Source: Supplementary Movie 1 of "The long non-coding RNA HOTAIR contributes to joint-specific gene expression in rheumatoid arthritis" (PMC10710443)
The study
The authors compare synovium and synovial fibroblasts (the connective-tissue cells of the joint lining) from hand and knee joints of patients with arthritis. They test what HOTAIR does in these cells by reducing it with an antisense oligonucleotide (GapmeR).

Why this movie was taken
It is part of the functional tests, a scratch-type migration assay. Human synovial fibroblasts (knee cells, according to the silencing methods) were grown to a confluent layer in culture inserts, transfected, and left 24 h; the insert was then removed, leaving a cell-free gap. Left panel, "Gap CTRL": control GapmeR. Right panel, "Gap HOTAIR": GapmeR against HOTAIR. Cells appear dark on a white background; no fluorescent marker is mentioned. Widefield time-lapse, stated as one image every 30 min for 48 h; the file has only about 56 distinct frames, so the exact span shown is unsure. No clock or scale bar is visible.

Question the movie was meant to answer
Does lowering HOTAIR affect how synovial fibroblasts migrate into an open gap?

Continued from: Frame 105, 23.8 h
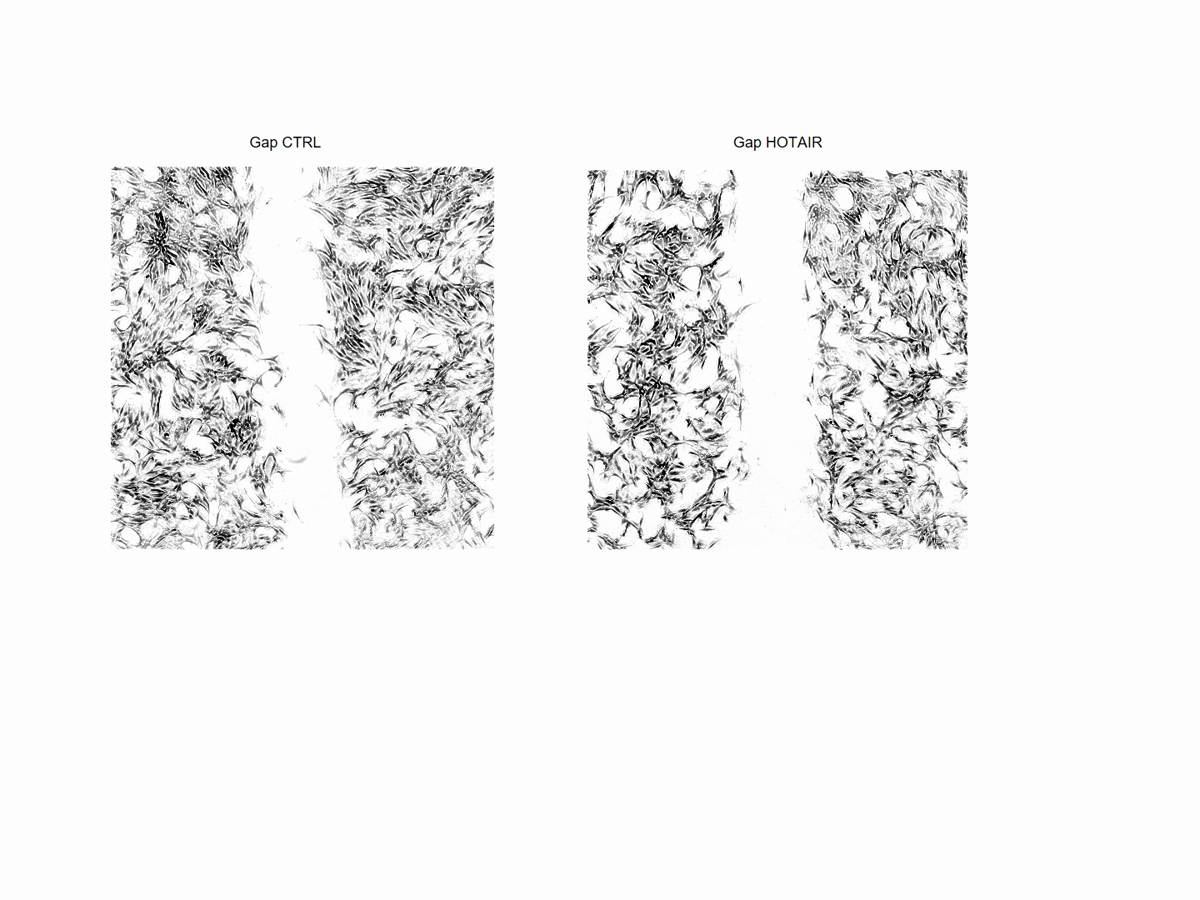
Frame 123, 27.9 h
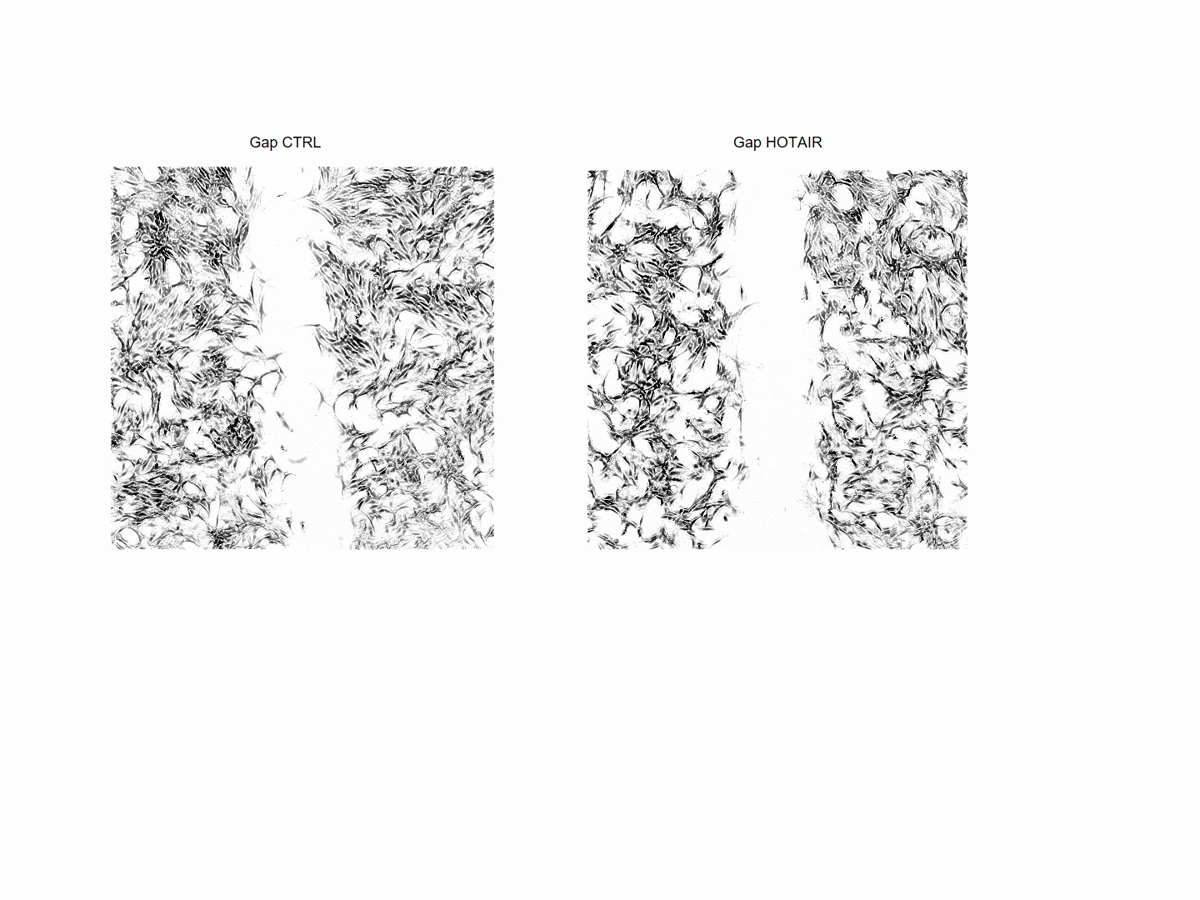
Control fibroblasts keep leaving in ones and twos, while the layers still do not advance as sheets. Along one border's lower half, the detached spindle cell drifts only slightly outward. Farther down, the slender cell that worked free shortens while a second, darker cell emerges from the border beside it, so the two compact bodies that stand there at the end are an escaped cell and a new arrival rather than the daughters of a division. Near the middle of that border, a branched cell has moved out to the edge with an elongated cell lined up behind it, which looks like following rather than solitary escape. On the facing border, the long thin tip persists without its cell body following, so protrusion alone is not producing translocation there. Rear release or adhesion to neighbours may be the limiting step.

The packed control knot also remains, with sparse cells beside it. In the silenced culture, one border becomes more porous midway as cells regroup around openings. The angled cell there keeps its long process, and high on the facing border a small branched cell now stands at the very edge with clear space around it. Silenced cells thus probe too, but they occupy about 8% of their gap against 15% in the control. The lead is growing, though one culture each cannot establish its cause.

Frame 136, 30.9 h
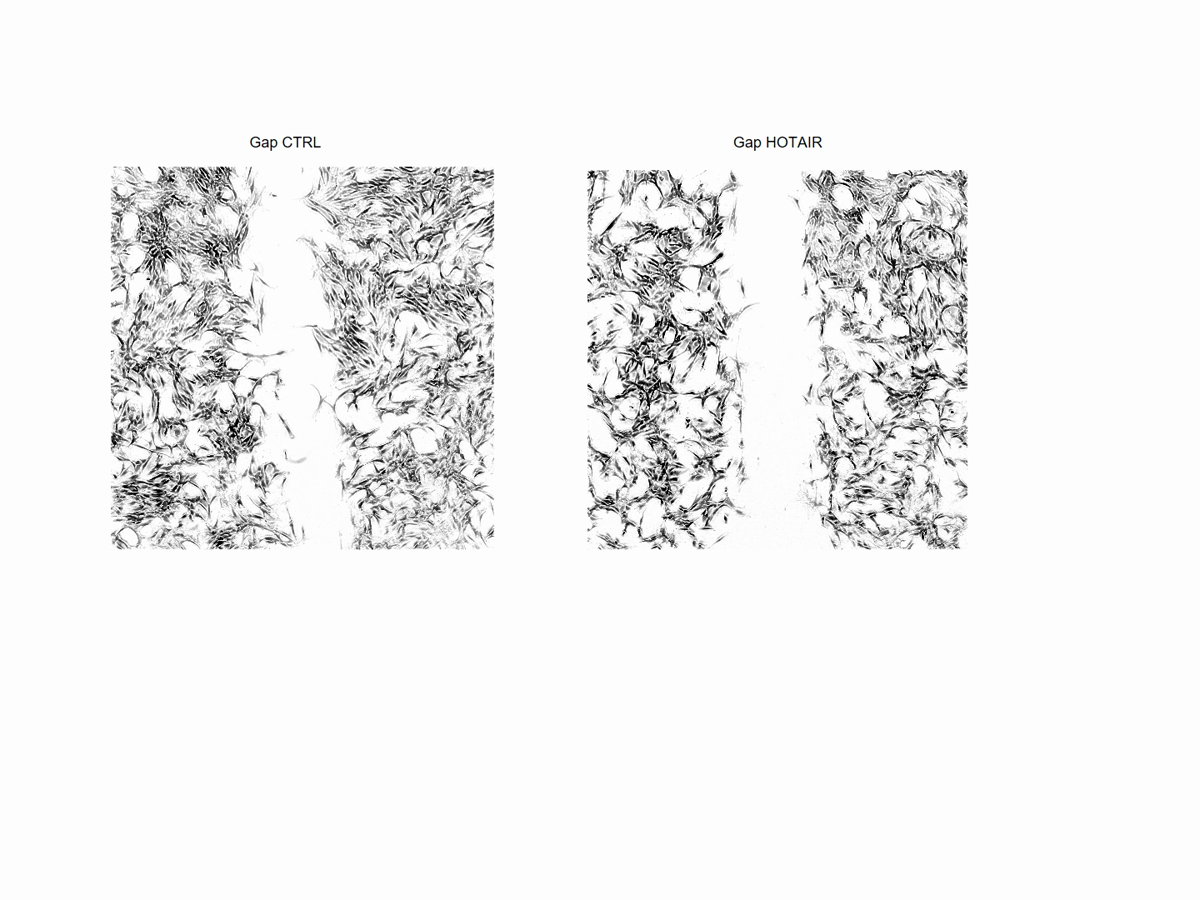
Control fibroblasts keep entering the gap, and one pair now moves out in line. From the middle of one control border, the branched cell narrows into a spindle and edges outward while the elongated cell behind it stretches to keep contact, so the two read as one long, straight reach. The rear cell is still tied to the layer, but the front cell has translocated. Contact guidance, or traction from the leader, could align them; neither is visible. The detached cell below becomes a longer spindle, as expected of a cell gripping and spreading on open substrate. Near the bottom, the two compact bodies become slender again and lie close together beyond the border. Since they arrived separately, this is reversible shortening and re-extension rather than daughters respreading.

Inside the control layer, a second radial cluster tightens between the original star and the border, so inward crowding is not unique to one site.

HOTAIR-silenced cells thin one upper strand and reshape their holes, showing continued motility. Their borders change as well: the angled process lengthens slightly, the small branched cell on the facing border draws out into a spindle pointing obliquely into the gap, and thin processes start from both borders lower down. They still cover only about 9% of their gap against 16-17% in the control, a lead that could reflect HOTAIR, cell number or both.

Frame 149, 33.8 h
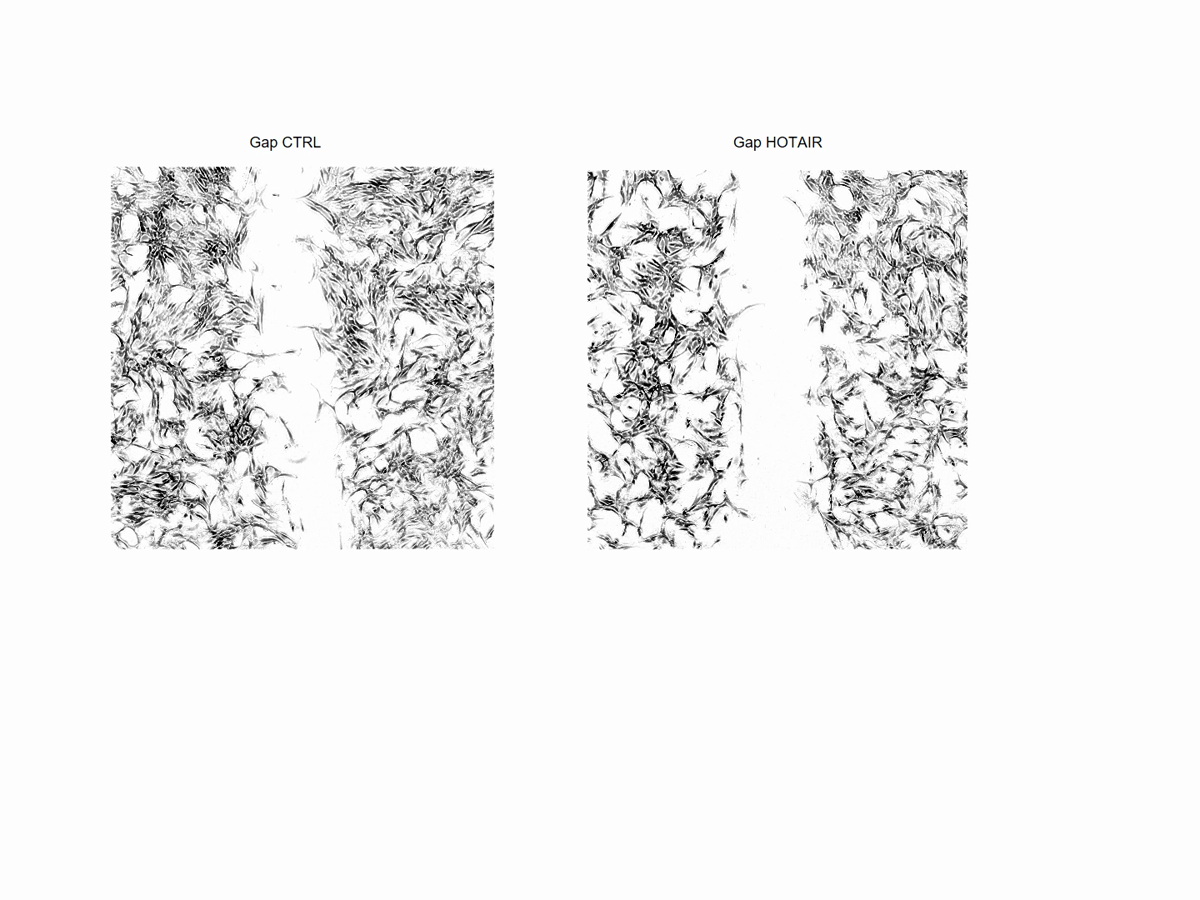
Control fibroblasts keep extending into the gap, with reach turning into displacement slowly and in only some cells. At the middle of one border, the front cell of the end-to-end pair moves outward by roughly half a body length while the cell behind it holds its place and stretches, its rear still in the layer. The link between them thins, so the leader is probably pulling free of its follower. The tip opposite remains outstretched without its body following. The detached spindle below travels little, so losing contact with neighbours does not guarantee movement.

A small compact body that has stayed near that spindle switches between a short spindle and a rounded form, and another sits near the bottom of the border. Reversible shortening by poorly spread cells fits better than division, since no second body appears. Deeper in, the second radial cluster tightens into a denser core, continuing the inward crowding.

In the silenced culture, a slender cell just off the border becomes a compact body, by retraction, rounding before division or detachment. High on the facing border, the oblique spindle extends clear of most neighbours, and lower down thin processes lengthen from both borders. These gains are few: silenced cells cover about 9% of their gap against 18% in the control, while their own layer opens further, so net outward supply looks weaker.

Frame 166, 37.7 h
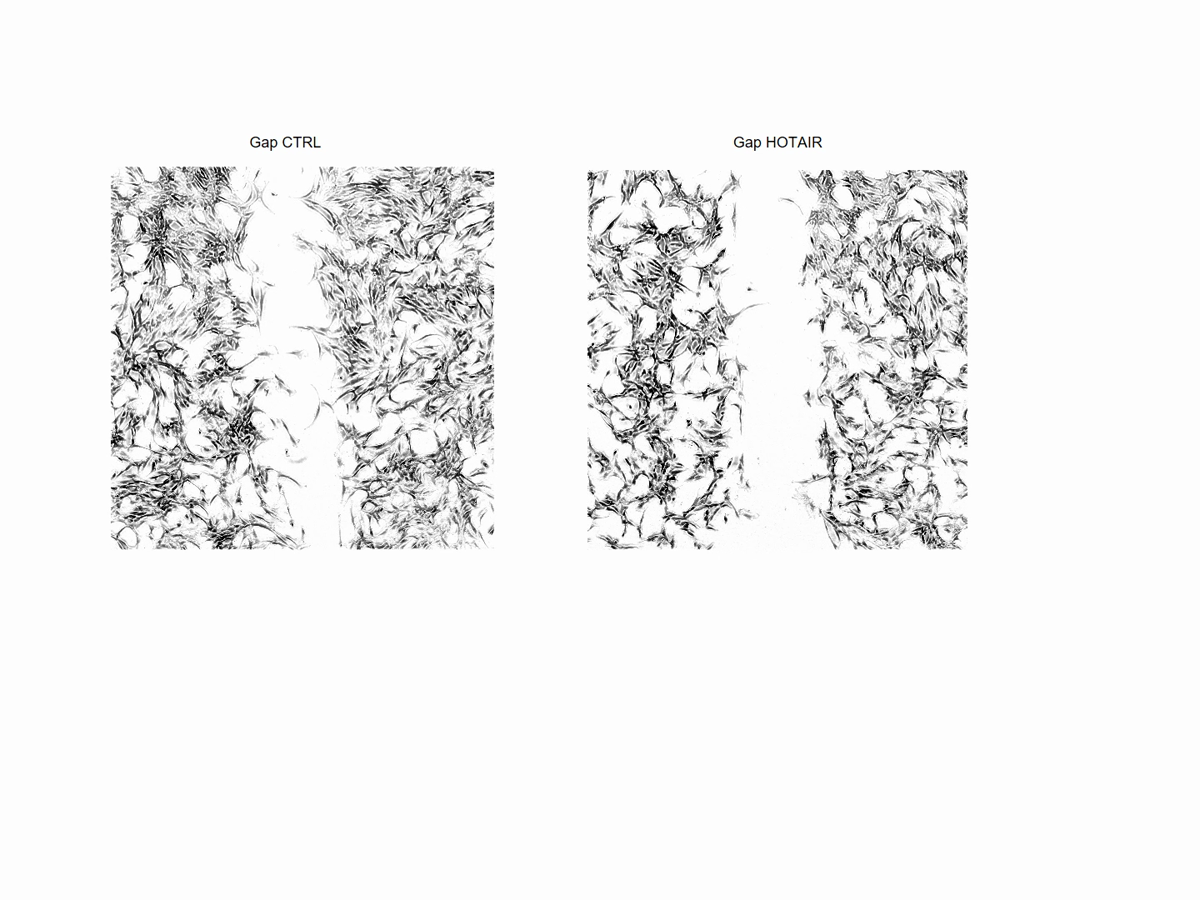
Control fibroblasts continue to enter the gap, and the end-to-end pair at mid-border now breaks up. The front cell separates and moves on, and the cell behind it draws in its long rear and is left as a spindle off the layer, having released its hold. Rear release can therefore succeed, though it took many hours. Another border process extends from below until it reaches toward the cell that left. On the facing border below its middle, the branched cell at the edge becomes a smooth curved spindle, touched near its middle by a short cell behind. A bowed shape suggests that its ends are anchored while the body is pulled taut, though adhesions are not visible. The earlier detached spindle still barely travels.

The second radial cluster stays tight for most of the interval, then its core looks looser, so inward crowding may be reversible; focus could contribute. The lower knot remains packed.

HOTAIR-silenced cells keep reshaping their holes, which grow. The angled process extends slightly farther, the oblique spindle high on the facing border swings toward the gap's middle, and lower processes lengthen from both borders. The compact body persists without visible respreading or division. Neither front advances as a sheet. Control cells cover about 20% of their gap against 9%, a difference no longer trivial but not yet separable from the loss of cover in the silenced layer.

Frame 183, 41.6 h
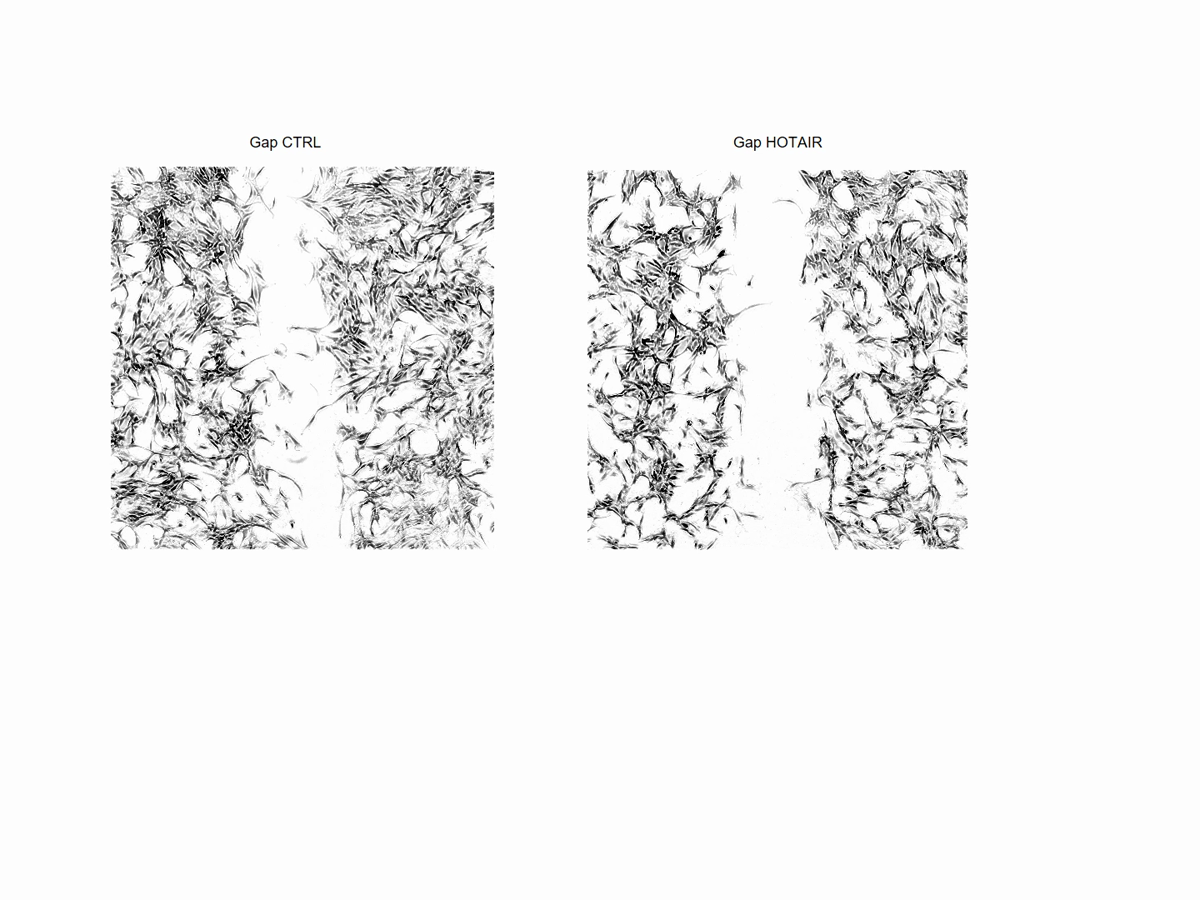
Control fibroblasts form another two-cell file, this time from the facing border. The lower part of the curved spindle stays out in the gap while the short cell behind it elongates, until the two lie almost end to end as a straight strand reaching from the layer into open space. A faint arc stays where the spindle's upper arm had lain, like a retraction fibre or a very thin remnant, so release of that tethered end would explain the straightening. Contact guidance along the first cell or shared matrix could align the second, though neither is visible. Across the gap, the inner of the two cells that left the opposite border draws into a small looped body, while its former leader remains a short spindle and has advanced farther. These cells are distinct, and one of them has now travelled well over a body length.

In the silenced culture, the compact body lengthens into a short, tailed cell, which argues against death and fits reversible retraction. A dark cell bordering a nearby hole becomes stouter. On the facing border, the spindle high up turns almost straight across the gap, while lower down a long process and a thin, frayed lamella spread in front of an edge-parallel file that has stood there since about 14 h. Silenced cells thus change shape and extend, but they cover about 9% of their gap against 22% in the control.

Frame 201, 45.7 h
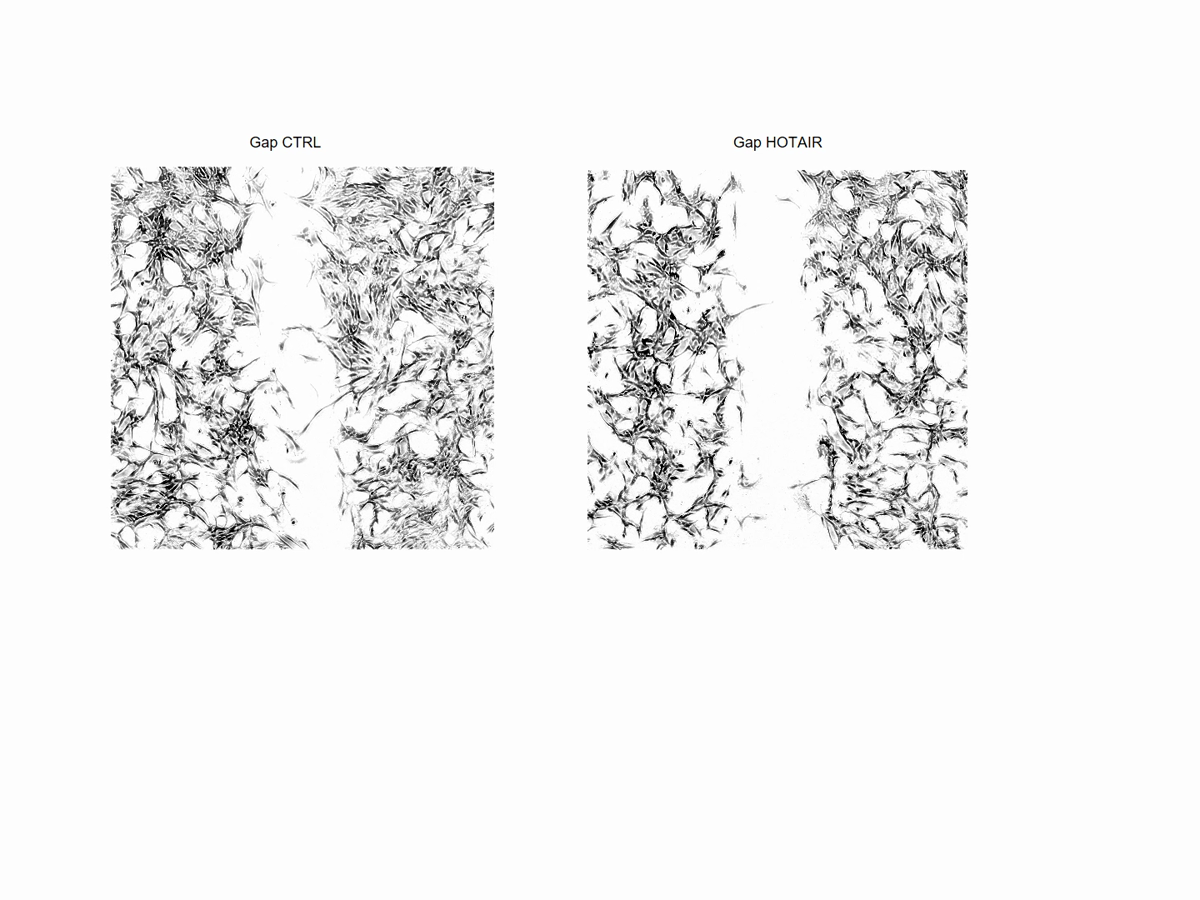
Control fibroblasts hold their two-cell file in the gap, but it does not become a stream. The end-to-end pair stays straight and joined to the layer, with no third cell clearly joining, and its tip comes close to the long-detached spindle from the opposite border. Farther up, the looped body moves away from its old leader and lengthens into a short curved spindle beside the tip of the slender cell on the facing border. This supports reversible retraction rather than death or division; renewed adhesion and spreading would explain it. The detached cells lower down barely travel, so movement on free substrate varies greatly between cells. Compact bodies stand near the bottom of that border; rounding for division, detachment or poor spreading are all possible.

HOTAIR-silenced cells gather into cords around enlarging holes, and the edge-parallel file thickens at one end into a clump. Cell-cell adhesion and contraction may favour this inward gathering, though cell loss could also thin the layer. A few silenced cells nevertheless leave: low on one border, a slender body separates from the layer, and the spindle high on the facing border now stands almost clear of it. The tailed cell becomes fainter and thinner, possibly by spreading. Control entry appears to have levelled off, with about 22% of the gap occupied against 9%.

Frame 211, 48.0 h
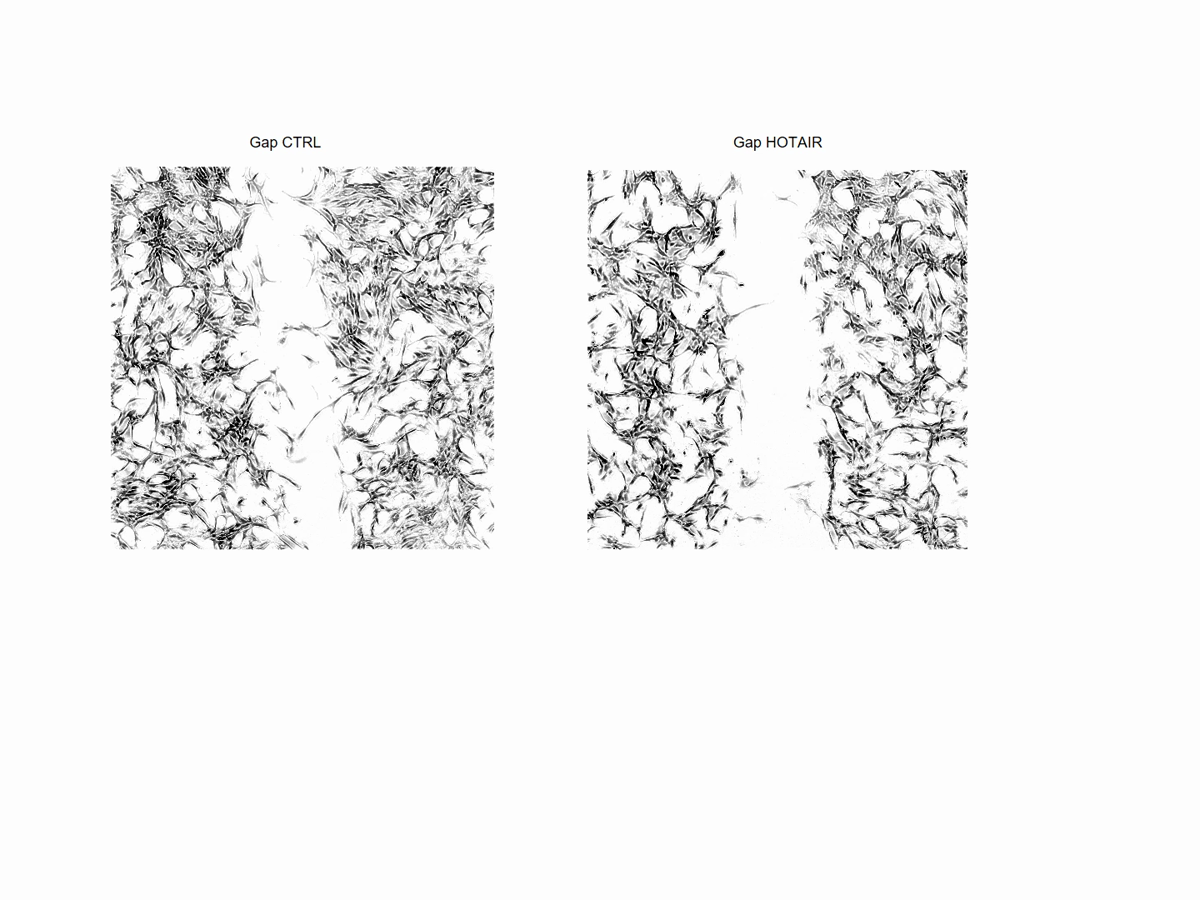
The fibroblasts end the recording with both gaps open and no sheet-like advance. The control two-cell file keeps its reach without recruiting a stream, and its tip almost meets the detached spindle from the opposite border, so individual cells nearly bridge the gap there. The cells nearby make little further headway. Neither free space nor a leading neighbour is enough to draw the layer across.

A few HOTAIR-silenced cells have also left their layers. In front of the edge-parallel clump, the long process loses its link and stands free as what look like two end-to-end cells, so it was not merely a protrusion. The spindle high on that border and a slender body low on the opposite one lie free as well. Farther up that opposite border, the angled cell still holds its long process without its body following, while the small tailed cell turns compact and dark again. Silenced cells therefore retain protrusion and can release their rears. Their cords and holes also persist, probably through cell-cell adhesion and contraction.

Control cells and processes finish covering about 22% of their starting gap, against 8% in the silenced culture, so their lead is clear in this pair of cultures. It fits a role for HOTAIR in supporting migration, but the wider starting gap contributes a little, and thinning of the silenced layer could mean fewer cells available to move. Replicates with cell counts, normalised for gap width, would be needed to decide.

